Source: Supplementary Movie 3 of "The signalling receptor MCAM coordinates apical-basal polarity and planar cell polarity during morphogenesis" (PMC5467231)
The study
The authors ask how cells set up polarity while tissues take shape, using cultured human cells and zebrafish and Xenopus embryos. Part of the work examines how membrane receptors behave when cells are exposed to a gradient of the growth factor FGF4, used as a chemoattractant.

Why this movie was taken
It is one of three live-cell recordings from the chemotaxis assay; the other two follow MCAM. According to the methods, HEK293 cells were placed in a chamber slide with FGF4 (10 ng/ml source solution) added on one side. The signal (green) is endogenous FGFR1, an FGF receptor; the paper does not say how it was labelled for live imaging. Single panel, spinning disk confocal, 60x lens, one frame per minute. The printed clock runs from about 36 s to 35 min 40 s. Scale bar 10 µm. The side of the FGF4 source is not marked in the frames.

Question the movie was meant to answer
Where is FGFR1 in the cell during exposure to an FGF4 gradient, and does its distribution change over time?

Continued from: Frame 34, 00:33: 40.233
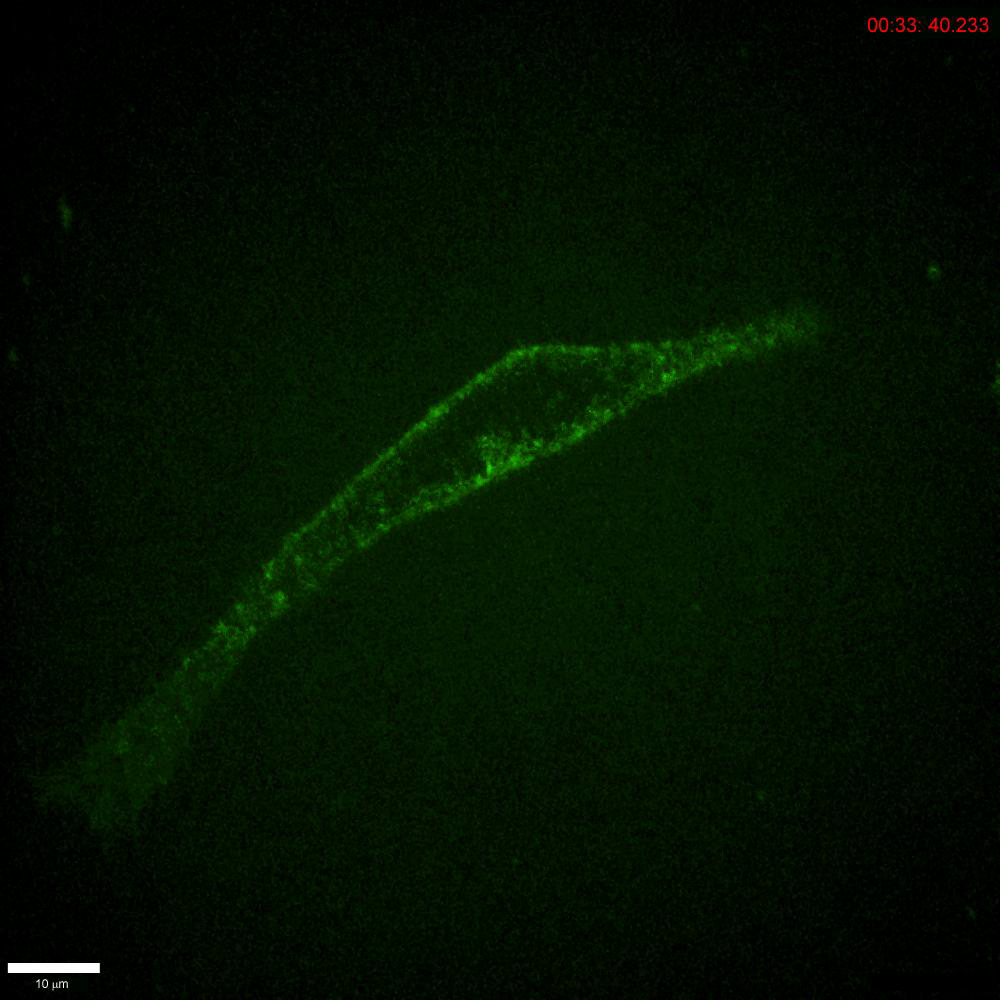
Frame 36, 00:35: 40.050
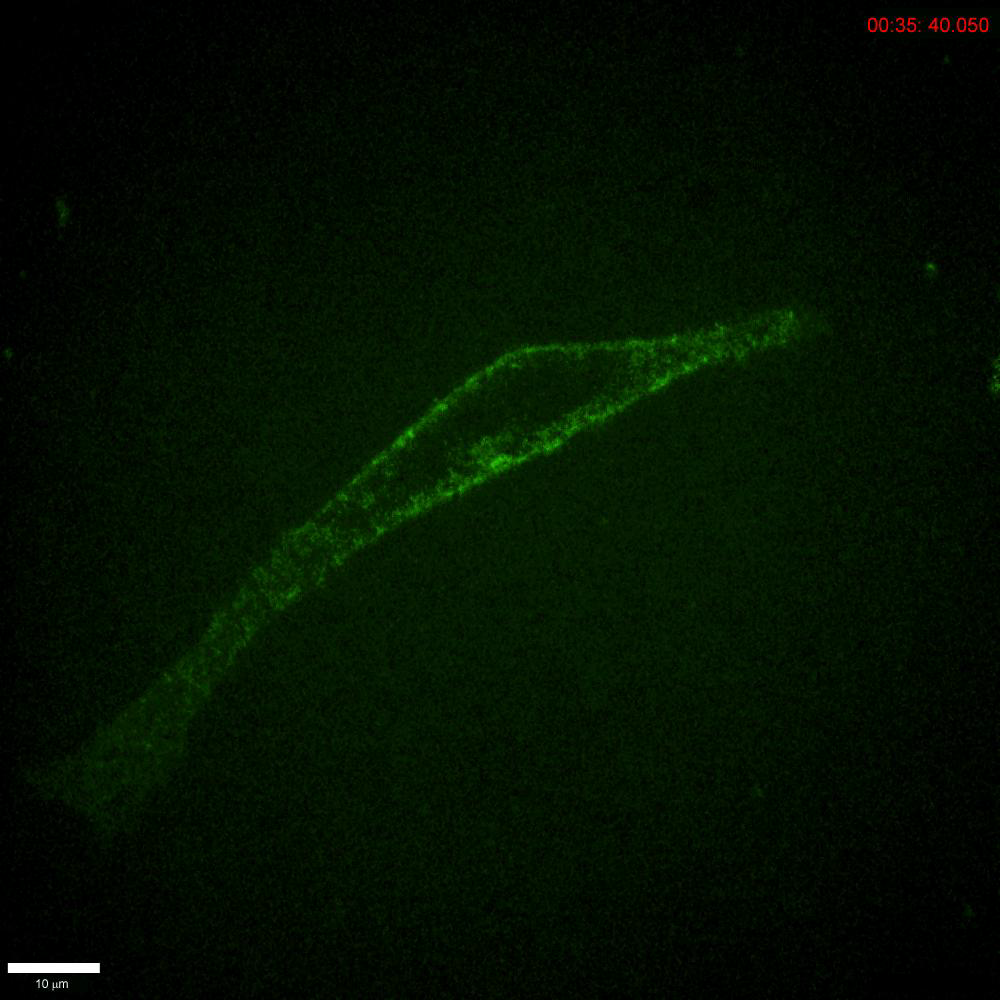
The cell ends the recording as it began, with FGFR1 along both long sides and in a persistent internal pool, neither end capped and no net travel beyond stage drift. At 34:40 receptor puncta spread along the cluster-side wall and into the body toward the fan. A minute later the pool lies flatter against that wall around one bright spot, consistent with continued vesicle traffic from a stable Golgi or recycling compartment.

The smaller end shows brighter grains just short of its faint tip in the last two frames, while the bright puncta in the fan-side neck fade. This is too brief and patchy to call recruitment, and a small focus change could contribute.

Over 35 minutes, FGFR1 thus moves locally without polarising lastingly in this cell. Gradient sensing could still rely on uneven receptor occupancy or downstream signalling, which this marker does not report; one optical section with an unmarked source cannot exclude a subtle bias.

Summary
FGFR1 binds FGF with heparan sulphate as co-factor and signals through its kinase domain; secretion, endocytosis, recycling and degradation set its surface supply. In this HEK293 cell, already elongated at 0:36, FGFR1 lines both long sides and the fan-shaped and smaller ends, and fills an internal pool beside the probable nucleus. The pool loosens, condenses and branches within minutes (inward branches at 10:40 and 28:40, flatter against its wall at 35:40) but stays in place, perhaps as a Golgi, recycling or post-Golgi storage compartment. Between about 4:40 and 9:40 both necks narrow, the fan-side one by roughly 2 µm, perhaps under tension between anchored ends. Small FGFR1-lined bumps or flaps appear at 8:40 beside the pool, at 18:40 on the fan-side neck, and around 20:40 to 23:40; each subsides within minutes, but after 18:40 the fan-side neck stays about 1 µm wider on its cluster side. The cluster-side wall looks grainy and broad around 28:40 to 31:40, then thins. After stage drift is removed, both tips stay within about 1 µm, and no lasting receptor cap forms by 35:40.

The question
FGFR1 occupies the cell surface broadly and a perinuclear pool, and over 35 minutes it shows local, reversible rearrangement but no sustained accumulation at either end. The frames at 0:36, 10:40, 18:40, 28:40 and 35:40 show this best. Whole-cell signal falls by about 40%, but the two end regions fade together: the ratio of smaller end plus neck to fan plus neck stays within about 11% of its starting value. The companion recording of endogenous MCAM also fades, so the loss here probably reflects bleaching or focus at least in part, rather than receptor loss. The movie answers the question partly. It argues against a large, stable FGFR1 cap in this cell, but the unmarked source prevents assigning front and rear, and one drifting optical section could hide a modest bias. With one cell, no no-gradient control and no directed movement, the movie cannot show whether FGF4 was sensed.

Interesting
The internal pool keeps to one long side of the body, beside the probable nucleus, rather than moving to its end-facing side. Its compartment may therefore be anchored without reorienting toward either end. I am confident of its position, less so of its identity: in other HEK293 cells, GFP-tagged FGFR1 sat mostly in post-Golgi vesicles carrying Rab8a, and 30 minutes of FGF2 did not visibly move it to the surface (PMC10741464). GM130, Rab11, Rab8a and nuclear markers would test it.

The necks narrow within about five minutes, and the fan-side one later partly widens again beginning at the site of a flap (18:40), while the tips stay put. This may be tension followed by local relaxation and actin ruffling in an anchored cell. I am fairly sure of the shape changes, because specks on the glass stayed about as sharp, but not of their cause; imaging F-actin, myosin and a general membrane dye, with and without FGF4, Arp2/3 or myosin inhibition, would separate tension and ruffling from receptor enrichment.

The outlines, smooth at 10:40, look grainier at 28:40 and 35:40. FGFR1 could be clustering or entering endosomes, but focus, wall slope or bleaching are strong alternatives, so confidence is low. Z-stacks with clathrin or Rab5 and a surface-only receptor label, compared with no-FGF4 cells, would test this.

